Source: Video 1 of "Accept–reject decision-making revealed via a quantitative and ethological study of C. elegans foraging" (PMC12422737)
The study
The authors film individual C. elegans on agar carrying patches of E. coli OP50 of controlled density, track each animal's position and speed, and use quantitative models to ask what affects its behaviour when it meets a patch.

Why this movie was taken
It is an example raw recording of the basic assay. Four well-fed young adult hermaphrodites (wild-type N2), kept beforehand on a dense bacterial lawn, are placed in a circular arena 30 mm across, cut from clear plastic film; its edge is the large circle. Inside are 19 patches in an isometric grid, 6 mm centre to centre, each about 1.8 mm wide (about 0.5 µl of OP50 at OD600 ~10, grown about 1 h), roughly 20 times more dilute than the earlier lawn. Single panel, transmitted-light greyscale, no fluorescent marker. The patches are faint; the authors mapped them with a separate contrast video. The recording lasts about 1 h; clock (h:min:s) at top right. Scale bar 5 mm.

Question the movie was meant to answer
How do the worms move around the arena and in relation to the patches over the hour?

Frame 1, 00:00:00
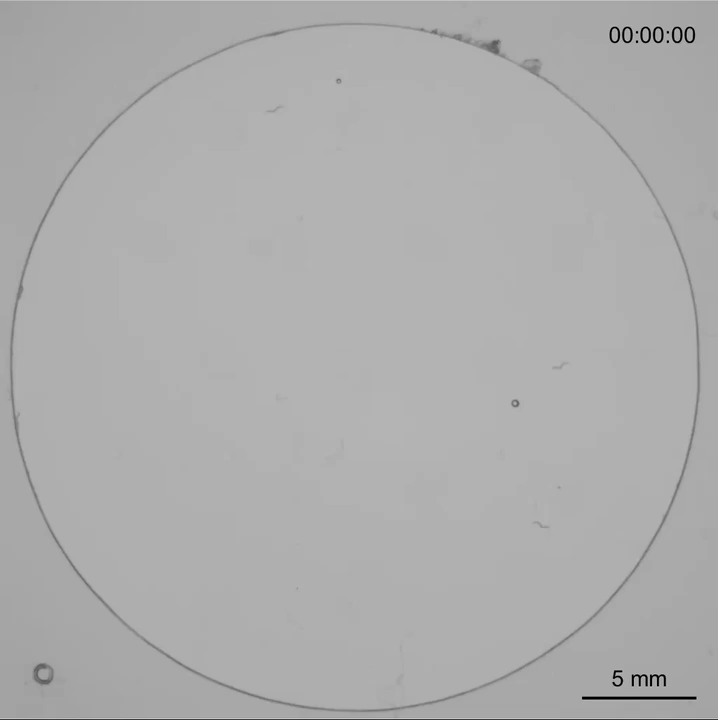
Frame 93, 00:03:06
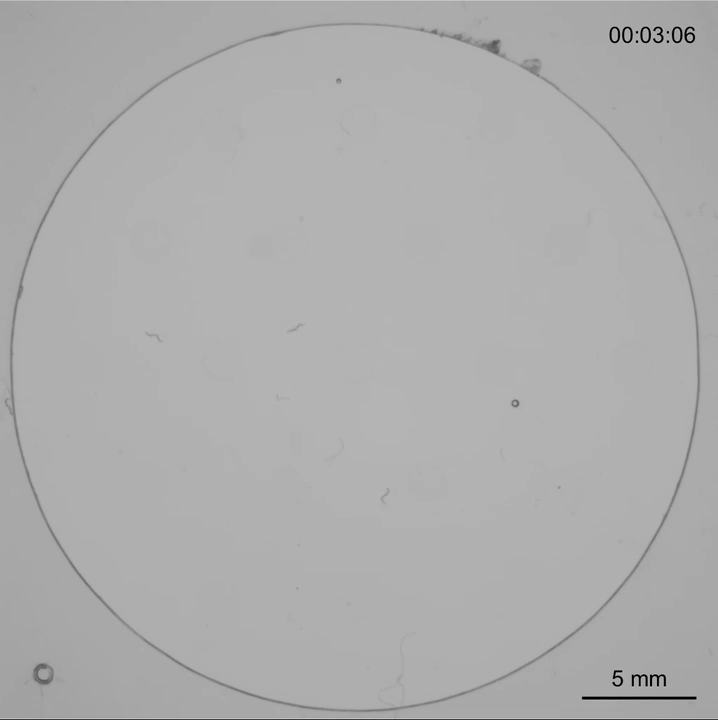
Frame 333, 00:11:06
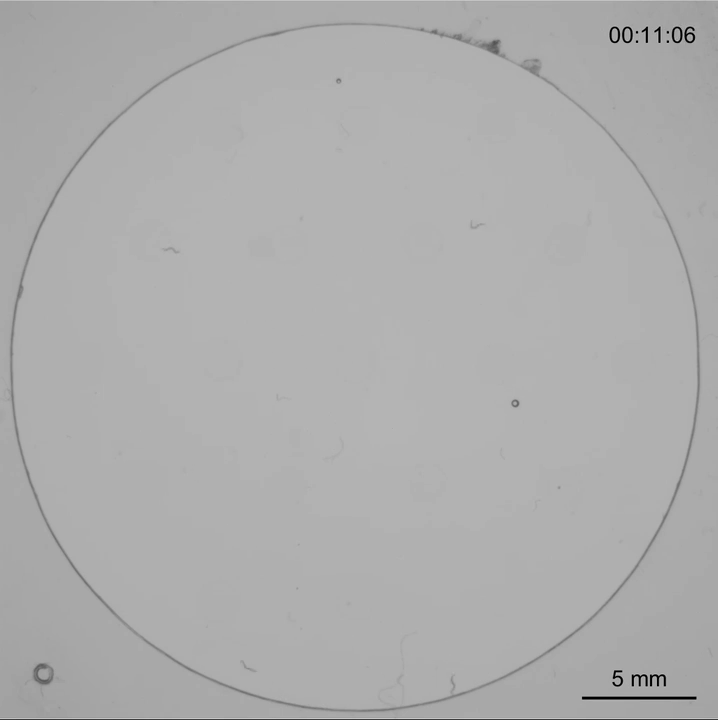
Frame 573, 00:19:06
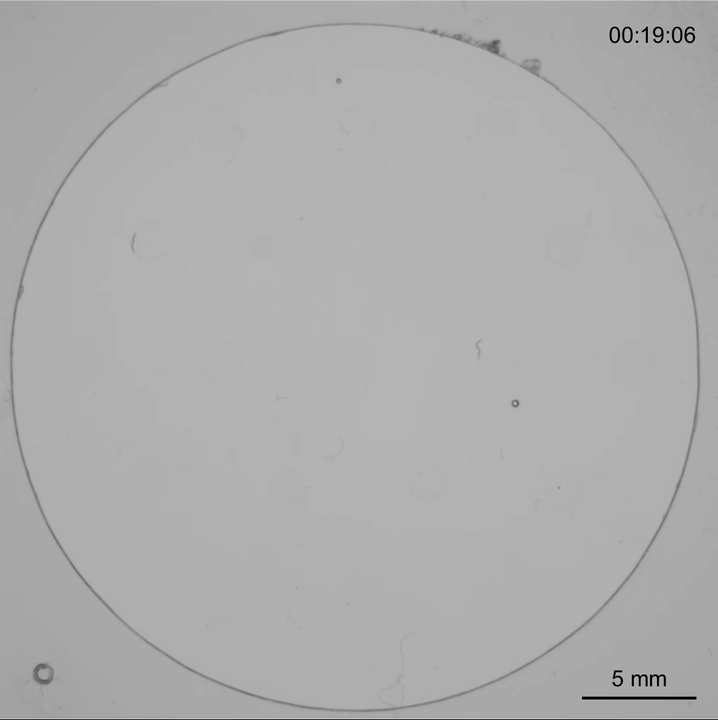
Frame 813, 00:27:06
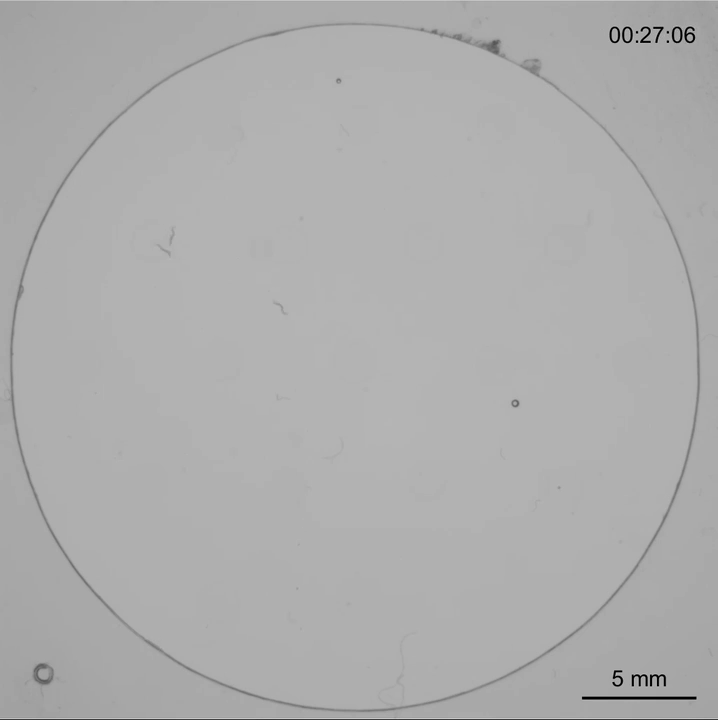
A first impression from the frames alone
Dilute patches are first sampled and rejected, then accepted by most animals within a fairly narrow time window. Frames: for about 16 min roughly twenty patch contacts all end within 90 s. The first lasting stay starts near 15:45, the second near 19:06, and three of four worms are on food by 28:24. Patch occupancy rises from 23% and 13% in the first two eight-minute blocks to about 80-90% from 32 min. Many rejected contacts still slow the worm, so detecting food and accepting it appear to be separate steps. Inference: the acceptance threshold falls as satiety wanes or memory of the dense lawn fades. Chance, bacterial growth and handling stress remain alternatives, and long stays raise occupancy by themselves.

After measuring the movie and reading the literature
Worms first reject, later accept thin food patches
In one dish, four well-fed worms moved from rich to thin food left every thin patch within 90 seconds for the first quarter hour (0 stays in 24 contacts) and later settled on some (8 of 25), which is what the source paper already reports.

The cause of the behaviour cannot be tested in this movie. What it shows is when worms stay, for how long, and whether they slow. That much is real, and it is the central result of the source paper.

I tracked all four worms against the authors' patch map; the one worm they also tracked agrees to a median of 0.09 mm. Before 15:40, 0 of 24 contacts became stays of two minutes, and the longest was 90 s. Afterwards 8 of 25 did. Shuffling labels within worms gives p = 0.011. First stays began at 15:43, 19:01, 27:07 and 28:01. Time at patches went from 25% and 14% in the first two eight-minute blocks to 80-91% from 32 min. Seventeen of 24 early contacts slowed the worm, so most rejections are not a failure to notice food; the other seven may be.

Several measurements limit this. First stays span 12 minutes, so the 'narrow window' fails. The 15:40 boundary was chosen after seeing the data: other cuts give p from 0.005 to 0.09, and dropping worm 3 gives 0.093. One worm declined only two contacts before staying. After a first stay, 13 of 17 contacts were still declined, so acceptance is not a lasting switch, and long stays account for much of the occupancy rise. No other opened movie is an independent plate of this assay.

The paper supplies the numbers this movie lacks. Its abstract says worms first reject several patches and then exploit. In 50 worms and 419 contacts, long visits start later and residence rises above permuted patches; this also holds among the 360 fully observed contacts. The rise is absent on the thinnest patches and immediate on the densest. Figure 2 separates undetected, declined and accepted contacts. Figure 1 and Videos 3 and 6 show worm 3 of this very movie, first exploiting at 19:00.

The reader's inference of waning satiety and fading lawn memory is the authors' own conclusion. Their model needs time off food and recent densities; starved worms accept almost at once; the transfer term drops out beside the satiety term. Growth is called negligible, although the fitted density rises slightly and the authors leave some room for growth or altered sensitivity. I found no test with non-growing bacteria.

The nearest other paper I opened, Iwanir 2016, concerns serotonin and fast slowing, not rejection followed by acceptance. Nothing is left as new beyond an emphasis on renewed rejection after a first stay, which the authors' ethograms already display. I score interest low.

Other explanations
1. Constant stay probability plus long stays (chance). Against: 0 of 24 versus 8 of 25. For: 4 worms, post hoc boundary, p = 0.093 without worm 3. Not excluded by this movie alone; the paper's 419 encounters in 50 worms, and the 360 fully observed ones, show long visits starting later, p<0.001. About 4%.
2. Bacterial growth. Against: called negligible from a fluorescence calibration. For: fitted lines rise somewhat in 0.5 ul patches with peptone, and the discussion allows small growth as a cause of fewer non-responding contacts. No non-growing bacteria test found. About 5% as the main cause.
3. Handling stress wearing off. Against: in multiple-density experiments (200 animals in the ethograms) the transfer term is n.s. when fitted with the satiety term. For: the transfer term alone is significant, so the separation is model-based. About 5%.
4. Failure to detect thin patches early. Partly true: 7 of 24 early contacts did not clearly slow and Video 6 marks some of worm 3's early contacts in orange as non-responding. Against as the whole account: 17 of 24 slowed. About 1% as the main cause.
5. Tracking or patch-map artefact. Very unlikely: agreement with the authors' track for 1 of 4 worms and patch rims in the median image match the mask.

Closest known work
PMC12422737 (source, opened): same movie, finding and explanation, with far more animals and controls. Nothing is left as new.
PMC4743430 (Iwanir 2016, opened at selected passages), the nearest other paper opened: serotonin speeds slowing and exploitation at newly met small patches; the passages read show no early rejection followed by acceptance of equal patches.
PMC12262243 (preprint of the source, not opened): same abstract.
PMC10752585 (abstract only): lawn leaving and arousal, not declining on contact.
PMC11335288 (review, abstract only).

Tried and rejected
First tracker pass latched onto static rim marks and lost a worm; fixed by removing static rim detections and re-seeding. Two spurious patches outside the arena were dropped. Video 4 colour classification is unreliable for short visits. The Video 3 dot is missing in 14 of 600 frames. Worms 2 and 3 pass close near 9 min; a swap involving worm 3 is argued against by the authors' track. A permutation after removing each worm's first stay gave p = 0.004, but I do not count it: what remains is later by construction. The 'narrow window' reading was rejected (first stays span 12 min).

